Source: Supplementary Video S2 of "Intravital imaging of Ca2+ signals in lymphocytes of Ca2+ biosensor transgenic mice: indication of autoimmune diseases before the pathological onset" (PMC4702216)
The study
The authors make transgenic mice in which Cre switches on the FRET calcium indicator YC3.60 in chosen cell types, and use them to film calcium signalling in immune cells inside living animals.

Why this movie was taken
It is part of the first test of the system in a living animal. The spleen of an anaesthetised YC3.60flox/CD19-Cre mouse, kept specific-pathogen-free and not immunised, was exteriorised and filmed by confocal microscopy; the indicator is expressed in B cells. Single panel. Colour is the YFP/CFP ratio (458 nm excitation) on a rainbow scale of relative calcium; the ratio rises when calcium rises. No colour key is visible in the frames supplied, and the purple area at the left is not identified. The numbers 1 and 2 mark cells whose time courses the authors plotted. 80 frames over 40 s, about 0.5 s apart; printed clock in seconds. Scale bar 25 µm.

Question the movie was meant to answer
How does calcium in individual splenic B cells behave over tens of seconds in a living, unimmunised mouse, and does it differ between cells?

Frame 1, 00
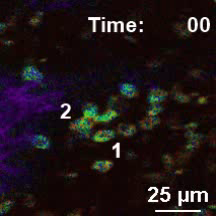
These are splenic B cells in a living mouse, each carrying its own cytosolic calcium sensor. In YC3.60, calcium-bound calmodulin folds onto the M13 peptide, bringing CFP and YFP together and raising the ratio. From other work, resting lymphocytes hold cytosolic calcium near 100 nM by pumping it out of the cell and into the ER. Antigen receptor signalling through Syk and PLCγ2 makes IP3, which empties ER stores; STIM1 then opens Orai channels, letting calcium in. Chemokine receptors can also mobilise calcium. The movie asks whether, without immunisation, individual cells hold a steady level or fluctuate, and whether neighbours do so together.

At the start the B cells, roughly 10 µm across, are scattered or loosely clustered, some touching, beside fibrous-looking material that is probably capsule or trabecula. They already differ: if the rainbow scale runs in the usual direction, cell 1 and the elongated cell just above it sit at intermediate ratios, while the rounded cell further above and those beside the fibrous area are lower. No cell is uniformly at the top of the scale. The speckle within cells, especially dim ones, is probably ratio noise rather than calcium microdomains. One frame cannot separate a steady set point from a passing transient.

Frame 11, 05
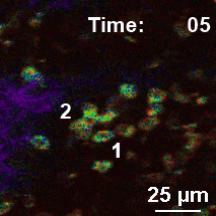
The B cells show no sustained or coordinated calcium response over these five seconds; they sit at low to intermediate levels and flicker out of step. Cell 1 flickers most visibly: its ratio jumps at about 1, 2, 3.5 and 4.5 s, but each jump is gone one frame later. The cell just below it does not follow, so each cell's flicker is its own.

A real calcium pulse should decay over more than one frame as SERCA and PMCA clear it, so this up-and-down alternation, no larger than the scatter in quiet neighbours, is best read as ratio noise; very brief local ER release cannot be excluded. In other work, splenic B cells stimulated through the antigen receptor hold calcium high for minutes (PMC8060033), and nothing like that happens here.

The rounded cell above cell 1, the upper cell beside the fibrous area and most others end slightly higher than they began. Cell-free tissue creeps up with them, so this slow shift probably belongs to the imaging and not to the cells' resting calcium.

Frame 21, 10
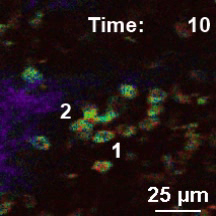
The B cells stay near their own low or intermediate calcium levels, with brief, unsynchronised departures and no sustained rise. Cell 1 varies by only a few per cent around the level it held in the first five seconds and is back at its mixed low-to-intermediate ratio by 10 s. Its swings still alternate from frame to frame and are no larger than those of its neighbours, so there is no sign yet that IP3 is emptying its stores; release and entry are balanced by the pumps.

The cell below cell 1 wavers, then ends with more high-ratio signal over about a second. One frame cannot show whether a transient is starting. Both cells beside the fibrous area stay low, and the upper one has lost the high-ratio patch it showed at 5 s. The bright cell of the cluster beside label 2 stays intermediate and edges up at 9-10 s, while the fibrous-side cells stay lower, suggesting that baselines may differ between cells.

The cells barely shift, as expected over 5 s even for crawling lymphocytes, so migration is unlikely to explain the flicker.

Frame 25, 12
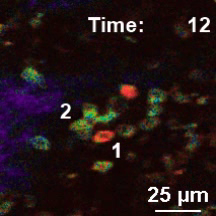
Two B cells now mount strong, cell-wide calcium rises, the first events clearly beyond the flicker. Cell 1 and the rounded cell above it climb together from about 10.5-11 s, each taking roughly a second, and pass half of their rise within about 0.1 s of each other, too close to rank. Both reach the presumed top of the scale by 12 s, with the high ratio appearing on one side before filling the sensor-bearing cytosol. Cell 1's lower, dimmer centre is probably its nucleus. Neither cell moves, and their neighbours stay low to intermediate, arguing against a focus or illumination artefact.

Such a rise would fit IP3-driven store release, perhaps already joined by Orai entry; its duration will help judge this. The pair lie nearly 30 µm apart with non-responding cells between them, so direct cell-to-cell spread is unlikely. A shared soluble cue reaching selectively responsive cells, or coincidence, is possible.

The cell below cell 1 falls back, so its 10 s signal was not an onset.

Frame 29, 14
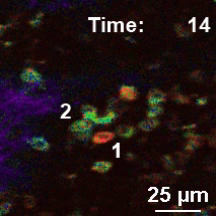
The two responding B cells now part ways: the rounded cell has begun to recover, while cell 1 holds most of its rise. The rounded cell was uniformly high until about 13 s, then turned patchy, and by 14 s it mixes high and intermediate ratios, still well above its earlier level. Cell 1 rose at the same time yet remains high around its dim centre, with only small drops at one end. Each cell therefore seems to set its own duration, even if a shared cue started both.

Falling calcium means that SERCA, PMCA and probably mitochondrial uptake now outpace release and entry in the rounded cell. Its high phase of roughly 2 s suits a store-release pulse with little sustained Orai entry; cell 1 may have longer release or some entry. YC3.60 binds calcium tightly, so near saturation it could hide an earlier decline.

Neighbours, including the cells closest to cell 1, only flicker, so the signal has not spread.

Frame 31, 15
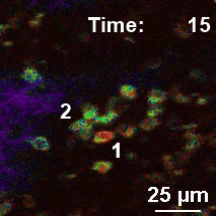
The rounded B cell is clearing its calcium quickly, while cell 1 has begun to recover more gradually. By 15 s the rounded cell has dropped to a mainly intermediate ratio with high patches left on one side, so most of its fall from uniformly high took about 2 s. Removal by pumps has therefore outpaced supply, and any Orai entry is too weak to hold a plateau, which strengthens the store-release reading for this cell.

Cell 1 is still mostly high about 4 s after onset, but it has lost roughly a third of its rise since its peak near 12.5 s, and the end away from label 1 leads by slipping to intermediate in successive frames. Because calcium should even out across so small a cell within about a second, this is more likely a noisy whole-cell decline than a stable local domain. Slower clearance than in the rounded cell could mean that some release or Orai entry continues against the pumps.

The cell beside cell 1 and the one below it each show a high patch. Neither is cell-wide, so a new response or spread cannot yet be claimed.

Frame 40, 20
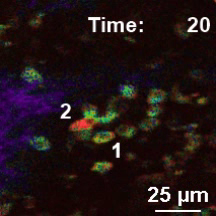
Cell 1 has completed its calcium transient just as a third B cell, the one nearest label 2 and so probably cell 2, fires. Cell 1 slips from mostly high at 15 s to a patchy mix by 17 s and is near its starting level by 18-19 s. Its response lasted about 8 s against roughly 5 s in the rounded cell, or 4.6 s against 3.1 s at half height; the rounded cell is low again by about 17 s. Neither cell held a plateau, so pumps cleared the calcium in both and any Orai entry was brief.

Cell 2 shows only scattered high signal at 19 s, then is high over most of its cytosol by 20 s. Most of its rise occurs within one 0.5 s frame interval, faster than the second or so taken by the first two cells, as expected if store release were regenerative, with calcium sensitising IP3 receptors. The cells touching it stay low to intermediate, so contact does not pass the signal on. Its delay of about 8 s after cell 1, only some 10-15 µm away, fits independent triggering better than a diffusing pulse.

The high patches beside and below cell 1 at 15 s never became cell-wide responses.

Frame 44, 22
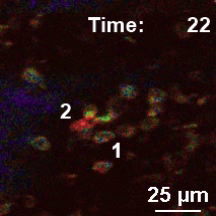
Cell 2 is holding its calcium high, about 2 s after firing. The end of the cell facing the cluster, still mixed at 20 s, turns high within the next second, so the rise now fills nearly all of the visible cytosol. Release, perhaps with some Orai entry, is still keeping pace with SERCA and PMCA. Because the sensor is probably near saturation, cell 2 could already be past its peak without showing it. The cells touching it remain mostly low to intermediate through 21 s, again arguing against contact-mediated spread, and cell 1 stays near its starting level without firing again.

At 22 s many B cells shift toward higher ratios at once, most obviously the cell below cell 1. The fibrous material dims and even cell-free tissue shifts the same way in that frame, while the tissue does not move sideways, so a one-frame signal fault is likelier than a synchronous calcium response. Only a rise that persists once brightness recovers would count as a fourth responder.

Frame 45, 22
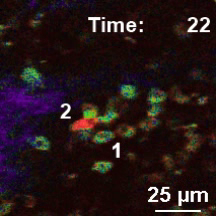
Cell 2 remains the only B cell in a clear calcium response. About 2.5 s after firing, it is still at the presumed top of the scale across nearly all its visible cytosol, both in the dim frame and now that brightness has returned, so its rise is not a product of the signal loss. Release, with or without some Orai entry, still matches pump clearance, though sensor saturation could hide an early decline.

The other B cells return to low or intermediate ratios as the field brightens. The cell below cell 1 does so too, so it was not a fourth responder, and the apparent field-wide shift was a one-frame imaging fault. The cell touching cell 2 above stays intermediate and the one below low, so a strong rise in one cell is still not recruiting its contacts. This favours triggering within, or selective sensitivity of, individual cells.

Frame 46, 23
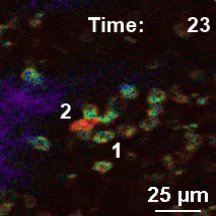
Cell 2 is still in its calcium response, now about 3 s after firing, and no other B cell has joined it. Its ratio stays near the presumed top of the scale across the visible cytosol, though slightly less even than half a second ago. That could be the first sign of pumps overtaking release as the sensor comes out of saturation, but one frame of mottling is within the noise. Cell 2 has already held its rise longer than the rounded cell's roughly 2 s high phase, again suggesting that each cell sets its own duration.

The cell touching cell 2 above drifts slightly lower. The one below gains some high-ratio signal where the two meet, which may be overlap with cell 2's light rather than calcium passing between them. Small high patches in cell 1 and the cell below it are not cell-wide, so neither counts as a response. The rounded cell that fired earlier stays low and has not fired again.

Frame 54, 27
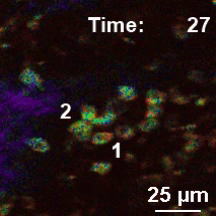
Cell 2 has now cleared its calcium, becoming the third B cell to complete a transient rather than settle on a plateau. Its ratio is still mostly high at 23.5 s, mixed by 24.5 s and back near its starting level by about 26 s, where it stays. The slight mottling at 23 s was therefore probably the start of recovery. The main fall, over about 2 s, matches the rounded cell's closely, as expected if release stops and similar SERCA and PMCA activity then clears the cytosol. Cell 1 took nearer 3 s, so it may have had some lingering release or entry. No slow tail remains in cell 2, giving no sign of continued Orai entry.

Cell 2's response lasted roughly 6-7 s, between the rounded cell's and cell 1's, so duration varies while the pulse-like form recurs. Its contacts still have not fired.

Cell 1 shows more high-ratio signal on one side at 27 s. This is not cell-wide and coincides with a tissue shift of about 1 µm, so one frame cannot establish a second response. The cell below it only flickers.

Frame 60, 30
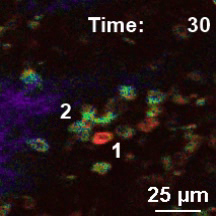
Cell 1 is firing a second time, so a single B cell can produce repeated calcium transients. The one-sided signal at 27 s was the start: cell 1 never returns to its resting ratio afterwards, stays slightly raised through 28 s with the end nearest label 1 leading, then climbs steeply from about 28.5 s and by 30 s is near the presumed top of the scale around the dim nucleus. This build-up takes nearly 3 s against about 1 s for the first rise, as might be expected if store release had to build from a weaker start before becoming regenerative. It begins about 16 s after the first onset and roughly 9 s after recovery. Cell 1's ER has therefore probably refilled, through SERCA and perhaps some Orai entry, and its IP3 receptors have recovered. Two events cannot establish a rhythm.

The lowest cell of the chain of three beyond cell 1's neighbour rises from about 28.5 s and is high throughout by 30 s, making it the likely fourth responder. The neighbour between it and cell 1 stays low, so direct relay is again unlikely; a shared cue or coincidence remains possible. The first rounded responder and cell 2 stay quiet. The upper cell beside the fibrous area shows only a one-sided high patch.

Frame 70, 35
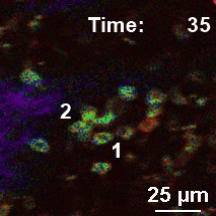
Cell 1 has finished its second calcium transient, while the fourth responder, the lowest cell of the chain, holds its rise longer. Cell 1 stays near the presumed top of the scale until about 31.5 s, is mixed within the next second and is close to its starting level by 34-35 s. Counting its slow build-up, this pulse lasts about 7 s, but it stays above half height for only 3.4 s against 4.6 s for its first, so duration varies even within one cell. A smaller ER refill or briefer IP3 production could explain that, but two pulses cannot tell.

The fourth responder is high throughout to about 34 s and becomes mottled at 35 s, some 6 s after its onset, perhaps as pumps begin to overtake release and any Orai entry. The cell between it and cell 1 never fires, nor does the chain cell touching it.

A B cell cut off by the upper right edge, of which only the margin is visible, turns high by about 33 s and stays so, making it a possible fifth responder. The upper cell beside the fibrous area loses its one-sided patch, so that was not an onset.

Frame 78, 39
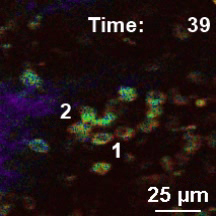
The fourth responder, the lowest cell of the chain, is finally clearing its calcium after the longest rise so far. It sags slightly from about 34 s, remains mostly high until about 37 s, is mixed by 38 s and mainly intermediate at 39 s, so its response lasted some 10 s, against roughly 5-8 s in the others. The mottling at 35 s thus belonged to a slow, partial decline, as if release or Orai entry kept feeding the cytosol against the pumps before it stopped and calcium fell quickly. Longer IP3 production or more Orai entry could explain the extra seconds, but its ending still points to a pulse that SERCA and PMCA can reverse.

The edge cell drops to a less high ratio at 39 s, perhaps starting to recover, though the tissue shifts by about half a micrometre in that frame. A small B cell near the right edge turns evenly higher in that frame, a possible onset that cannot yet be confirmed. Cell 1 and cell 2 only flicker.

Over 39 s, a few B cells fired separate, mostly single pulses while most stayed quiet. Intermittent receptor input is a plausible trigger, but the sensor cannot identify it, and surgery or illumination could contribute.

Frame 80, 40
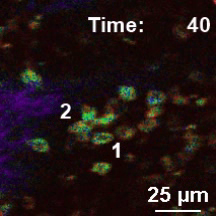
No B cell fires a convincing new pulse in the last second, and the movie ends with most of them flickering around low to intermediate calcium. The cell cut off by the upper right edge returns to a high ratio, so its dip at 39 s was not recovery. About 7 s after it turned high, calcium release, perhaps with Orai entry, still appears to balance the pumps, and the recording stops before its duration can be known. The small cell near the right edge drops back within the second, so its rise at 39 s was not an onset.

The fourth responder stays patchy and does not climb back to a cell-wide high, consistent with SERCA and PMCA having cleared most of its pulse. Its chain neighbour shows only a partial high patch, within the usual noise. Cells 1 and 2 do not fire again, so 40 s is too short to tell whether cell 1's two pulses belong to a regular rhythm.

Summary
Splenic B cells here keep cytosolic calcium low to intermediate most of the time, and a few interrupt that state with brief, cell-wide pulses. Known lymphocyte physiology suggests that IP3 releases ER calcium, Orai may add entry, and SERCA and PMCA restore the baseline; the movie shows only the calcium. For about 10 s the cells merely flicker within the noise. Cell 1 and the rounded cell above it then rise together from about 10.5-11 s; they recover by about 18-19 s and 17 s. Cell 2 fires at about 19.5 s and has recovered by about 26 s. Cell 1 begins a second, slower rise at about 27 s, which ends at 34-35 s, while the lowest chain cell rises from about 28.5 s and clears only by 39 s. A cell at the upper right edge turns high by about 33 s and is still high at 40 s. Touching neighbours stay quiet, and the cells barely move.

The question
The movie answers partly. Individual B cells do fluctuate, and they differ: most show only noise-level flicker, three fire one complete pulse, cell 1 fires twice, and the edge cell stays high to the end. Completed pulses last roughly 5-10 s, or 3.1-8.6 s at half height. The clearest evidence is at 14 s (cell 1 and the rounded cell), 22 s (cell 2, although that one frame is faulty across the field) and 30 s (cell 1 again and the chain cell), against low to intermediate ratios in these cells at 0 and 40 s. One field and 40 s cannot give firing rates or rhythm. In the paper's 5 min recording of a spleen (Video S6) strong pulses were rare among many more cells, so this field may be unusually active. T cells in unchallenged lymph nodes also show spontaneous cell-wide transients (PMC5747518). Without a key, absolute calcium is unknown, and exteriorisation or illumination could contribute.

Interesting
First, both of cell 1's rises nearly coincide with another cell's: half-rise times fall within about 0.1 s of the rounded cell's, then 0.7 s of the chain cell's, with quiet cells between. A shared soluble or mechanical cue could do this, but two pairings may be chance; low confidence. Longer recordings with shuffled-onset statistics, then chemokine-receptor blockade, would test it.

Second, pulses reach a similar high ratio but vary in shape, even within cell 1 (a fast rise and 4.6 s at half height, then a slow rise and 3.4 s). Strength might be encoded in duration, or saturation of the sensor or colour scale might hide amplitude differences; ionomycin drives splenic B cells toward the same end of the scale (Video S1). The variation is fairly secure, its meaning is not. A lower-affinity sensor, with Orai or IP3-receptor inhibition, would separate these.

Third, the elongated cell touching cell 2's cluster holds an intermediate ratio without firing, while both cells beside the fibrous area stay lower. Baselines may reflect B-cell subset or recent signalling, or just sensor brightness, depth and light spilling in from the low-ratio fibrous material; low confidence. In situ calibration with subset markers would help.

